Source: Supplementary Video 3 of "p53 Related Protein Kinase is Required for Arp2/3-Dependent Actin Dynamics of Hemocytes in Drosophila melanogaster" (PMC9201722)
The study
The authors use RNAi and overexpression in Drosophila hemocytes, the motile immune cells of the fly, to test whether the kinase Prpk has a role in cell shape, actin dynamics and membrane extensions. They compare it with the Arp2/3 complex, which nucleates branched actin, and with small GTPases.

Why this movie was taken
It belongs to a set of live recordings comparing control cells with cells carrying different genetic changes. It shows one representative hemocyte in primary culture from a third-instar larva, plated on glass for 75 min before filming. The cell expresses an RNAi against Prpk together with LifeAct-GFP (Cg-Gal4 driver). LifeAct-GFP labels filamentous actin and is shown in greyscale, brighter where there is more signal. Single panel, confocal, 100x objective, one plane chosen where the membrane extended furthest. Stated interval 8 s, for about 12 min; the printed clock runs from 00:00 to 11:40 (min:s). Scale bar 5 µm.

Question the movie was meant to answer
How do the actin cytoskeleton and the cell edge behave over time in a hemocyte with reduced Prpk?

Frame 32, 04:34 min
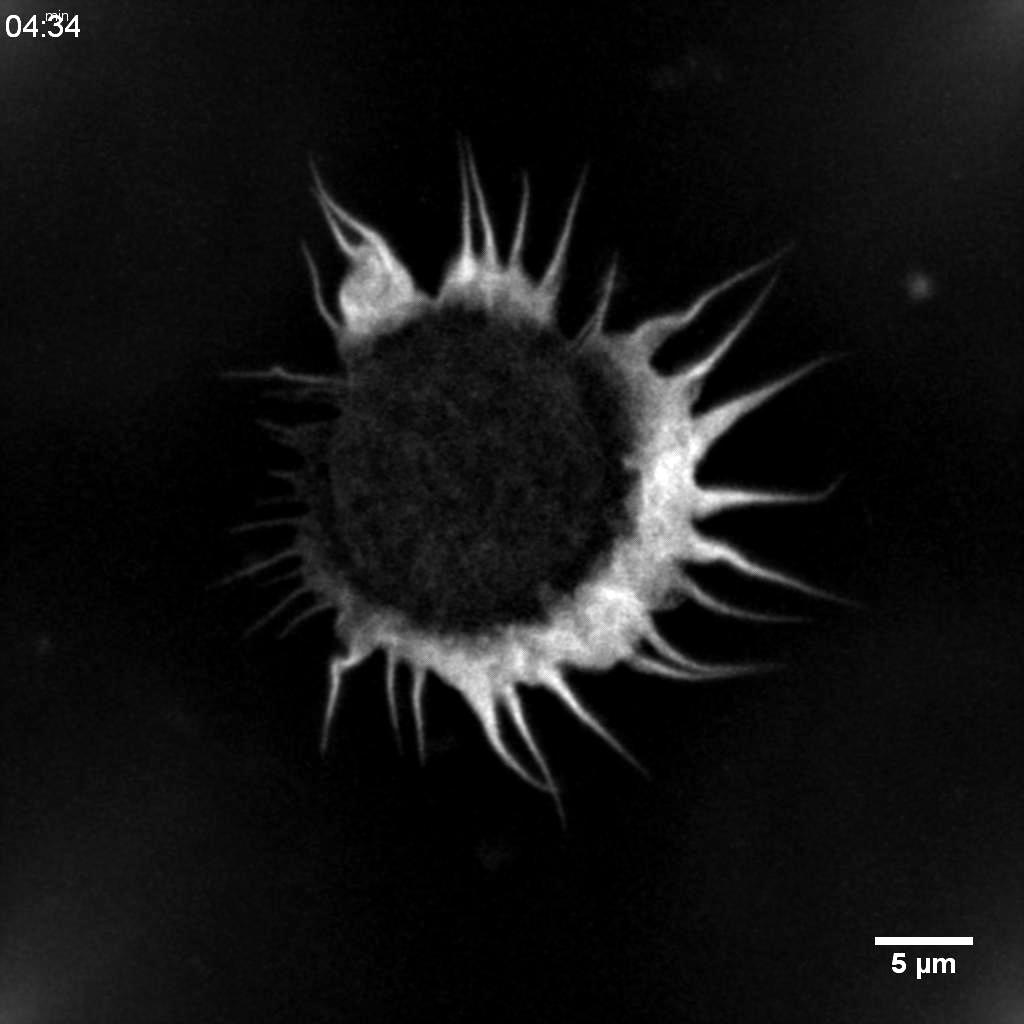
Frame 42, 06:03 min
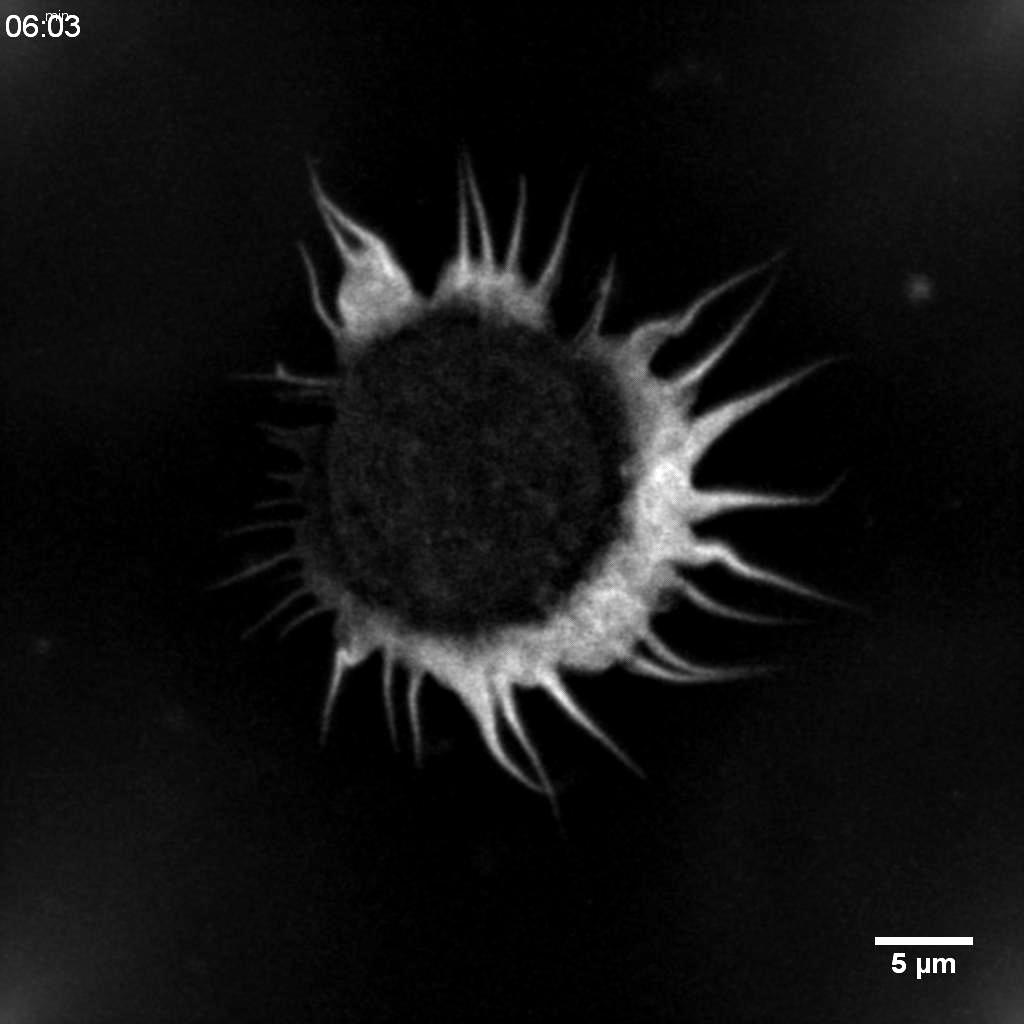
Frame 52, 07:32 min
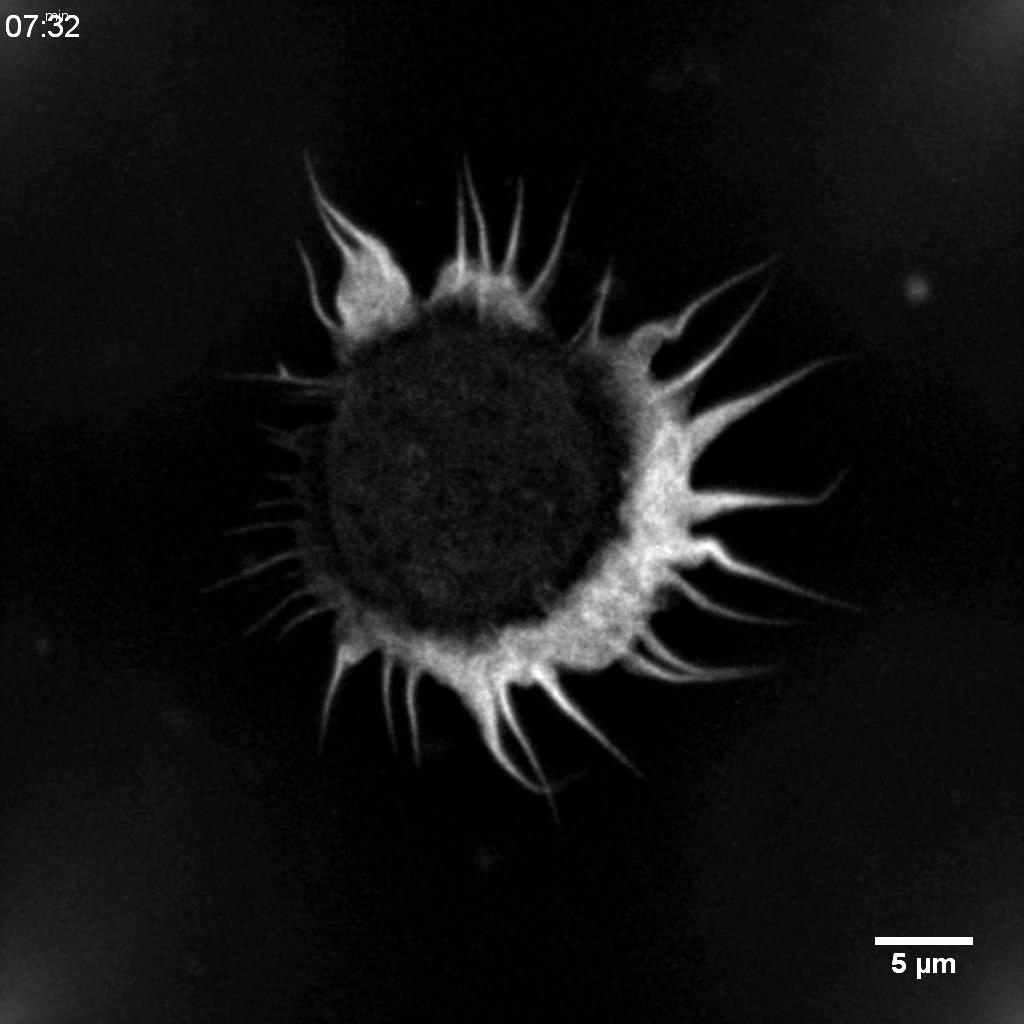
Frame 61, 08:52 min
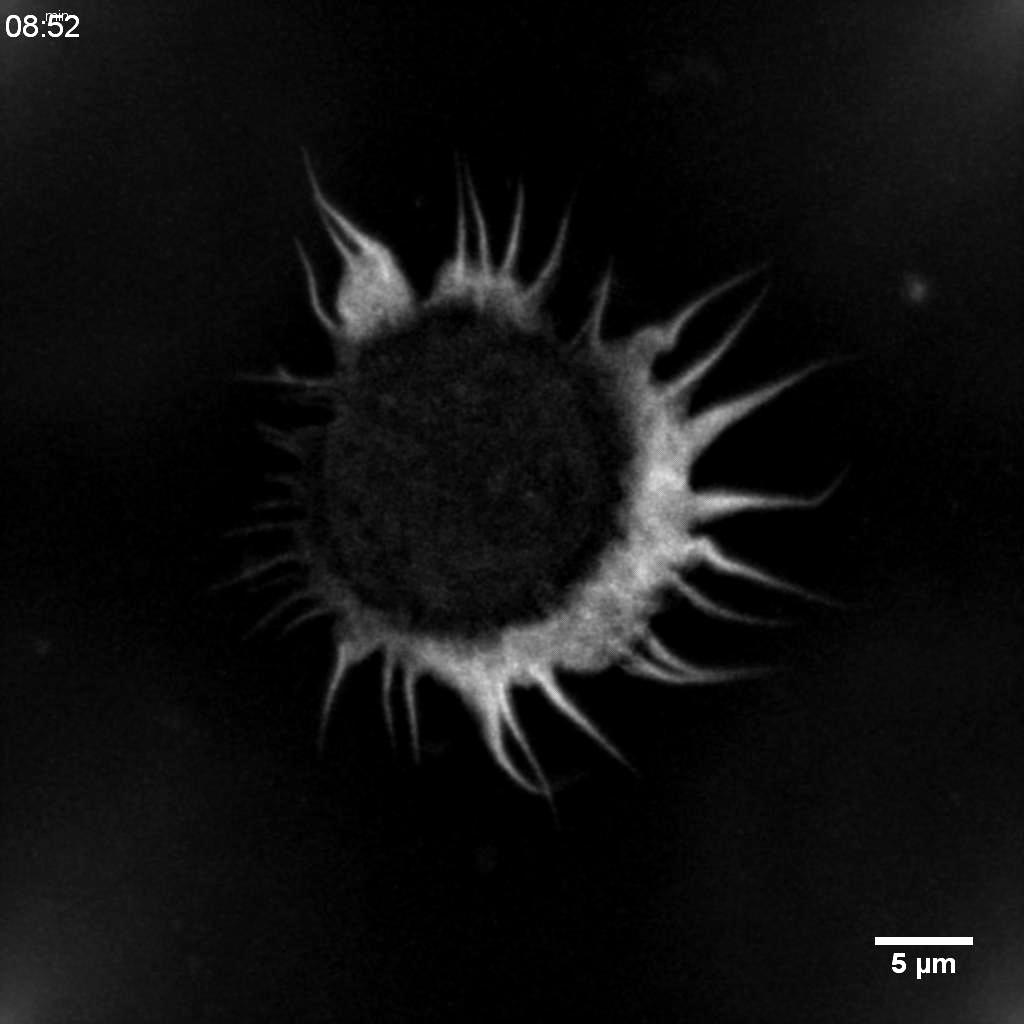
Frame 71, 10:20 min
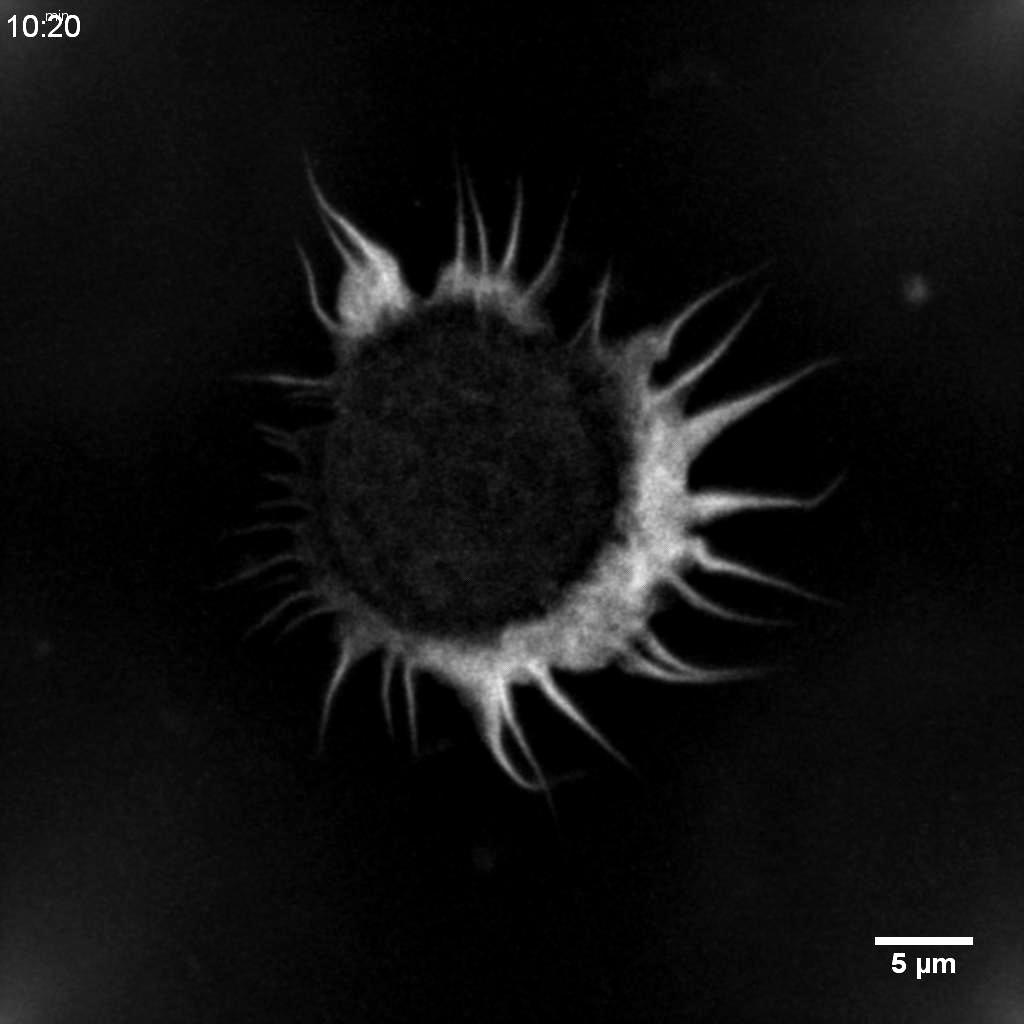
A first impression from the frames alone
Bundles buckle near their roots and the bends are carried into the rim instead of springing back. Seen: bends sharpen from about frame 28, outer shafts hold nearly the same lines, and the corners then move toward the rim and are absorbed over minutes (hooked spike by about frame 71, Z-bend by about frame 77, elbow as a knob around frames 42-52). Known: retrograde flow and twist can buckle filopodial shafts in other cells. Inference: the rim swallows slack bundle while the outer shaft stays attached, so length may be fed from the tip or the base may move under a held shaft. Pure pulling on an anchored retraction fibre should straighten it, so this geometry needs compression, sideways base motion or torque.

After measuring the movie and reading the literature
Three actin spikes bend near their roots
In one fly immune cell with reduced Prpk, three actin spikes bent near their roots and the bends crept into the cell edge and disappeared over minutes; one of the three clearly shortened from its outer end at the same time, and the cause is untested.

What is untested comes first: no measurement here shows a force, an adhesion or the direction of actin movement in all three spikes. The one flow test possible on the shafts was inconclusive, with 6 of 10 leaning inward, 4 of 10 outward, and all scores weak.

The bends themselves are real. In this single Prpk-knockdown hemocyte, 3 of 3 named spikes develop or exaggerate a bend near the root while the outer shaft keeps its line, and each bend then moves into the bright rim and disappears. The hook is bent from the start and its crest grows from about 0.3 to 0.9 um; the Z-bend grows from 0.15 to 0.43 um. Both creep inward at about 0.2-0.25 um/min after frame 29. The elbow's corner is sharpest around frames 33-45 and travels about 1.7 um inward between frames 25 and 53. Outer shafts shift sideways by about 0.1 um at most. Drift was corrected using debris and control spikes keep their width. The movie was averaged in time with wrap-around, so frame 80 contains 43% of frame 1; the straightened spikes there are not spring-back.

The cause is only partly supported. In 1 of 3 spikes, the elbow, the outer end withdraws about 1.4 um between frames 28 and 44, just as its corner forms and is taken in. That suggests a bundle withdrawing along its line and yielding at the root, rather than a shaft held still and fed from the tip. But the faint ends of the other two do not withdraw over frames 10-40 and even appear to move outward, a measurement I do not trust yet cannot dismiss. Sideways motion of the root remains a serious rival.

One Arpc4-knockdown spike looks similar by eye, and another shows its bright segment collapsing inward without a bend. The control has no spikes and Cdc42V12 was not measured, so nothing here is specific to Prpk, and with one cell per genotype I do not generalise.

The paper calls these protrusions 'highly static'. I found no mention of bending in the passages read or in Figures 1 and 2; the other figures were not viewed. Kinks near filopodial roots (PMC9068697) and buckling with shortening (PMC8960877) are known elsewhere. This is a new case of a known kind, of modest interest. Raw unaveraged data, actin photomarks and a Z-stack would decide the cause.

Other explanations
1) Root or web moves sideways beside a stationary outer shaft: about 30%. For: webs change shape; no measurable axial flow in hook and Z. Against: elbow end withdraws; the rim edge in 3 usable bays changes by only about 0.2-0.4 um, one inward (elbow bay), one outward (below the curved spike), one nearly still, versus 1.1-1.7 um of bend travel. 2 of 5 bays were unusable, including the two beside Z and hook, so this is weak there. 2) Torque/helical buckling: about 10%. Known in filopodia (PMC8960877); no rotation seen, but one plane cannot exclude it. 3) Tilt through the plane: about 5%; control widths are steady, no Z-stack. 4) Tip growth feeding a held shaft (the first reader's option): about 5% as a general account; contradicted in the elbow, but the apparent outward movement of hook and Z ends at f10-40 would fit it. 5) Drift, averaging or splice as the cause of the bends: rejected for f3-78.

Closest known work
PMC9068697 (opened, passages), nearest: in neuronal growth cones, kinks and lateral shifts occur in cofilin-rich filopodial bundles near the base, with waves along the base; it credits myosin II from earlier Aplysia work. Same: kinks near the root of actin bundles. Differs: neurons, bases mostly behind the lamellipodial veil, 2-min movies; here hemocyte spikes outside the rim and bends absorbed over minutes. PMC8960877 (opened, passages): filopodia buckle, coil and shorten with retrograde flow, attributed to twist; bead transport about 150 nm/s, far faster. PMC7296148, PMC7882613: not opened, abstract openings only. PMC9201722: source, opened in passages. Left as new: only the cell type and genotype, and the slow absorption of the bend into the rim; that mechanism is not shown to differ.

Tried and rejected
Minimal-path length for slack: noisy, trims corners. Maximum-curvature search for hook and Z: picked rim texture, replaced by crest height. Fixed-threshold tips: confounded by bleaching; bleach-corrected ends usable only for the elbow, uninformative for the top-left spike (0 throughout) and contrary or unreliable for hook and Z. Texture flow: inconclusive, 6 of 10 inward, 4 of 10 outward. Two rim-edge lines dropped, probably crossed by the moving bends. Video2 lateral trace unstable.

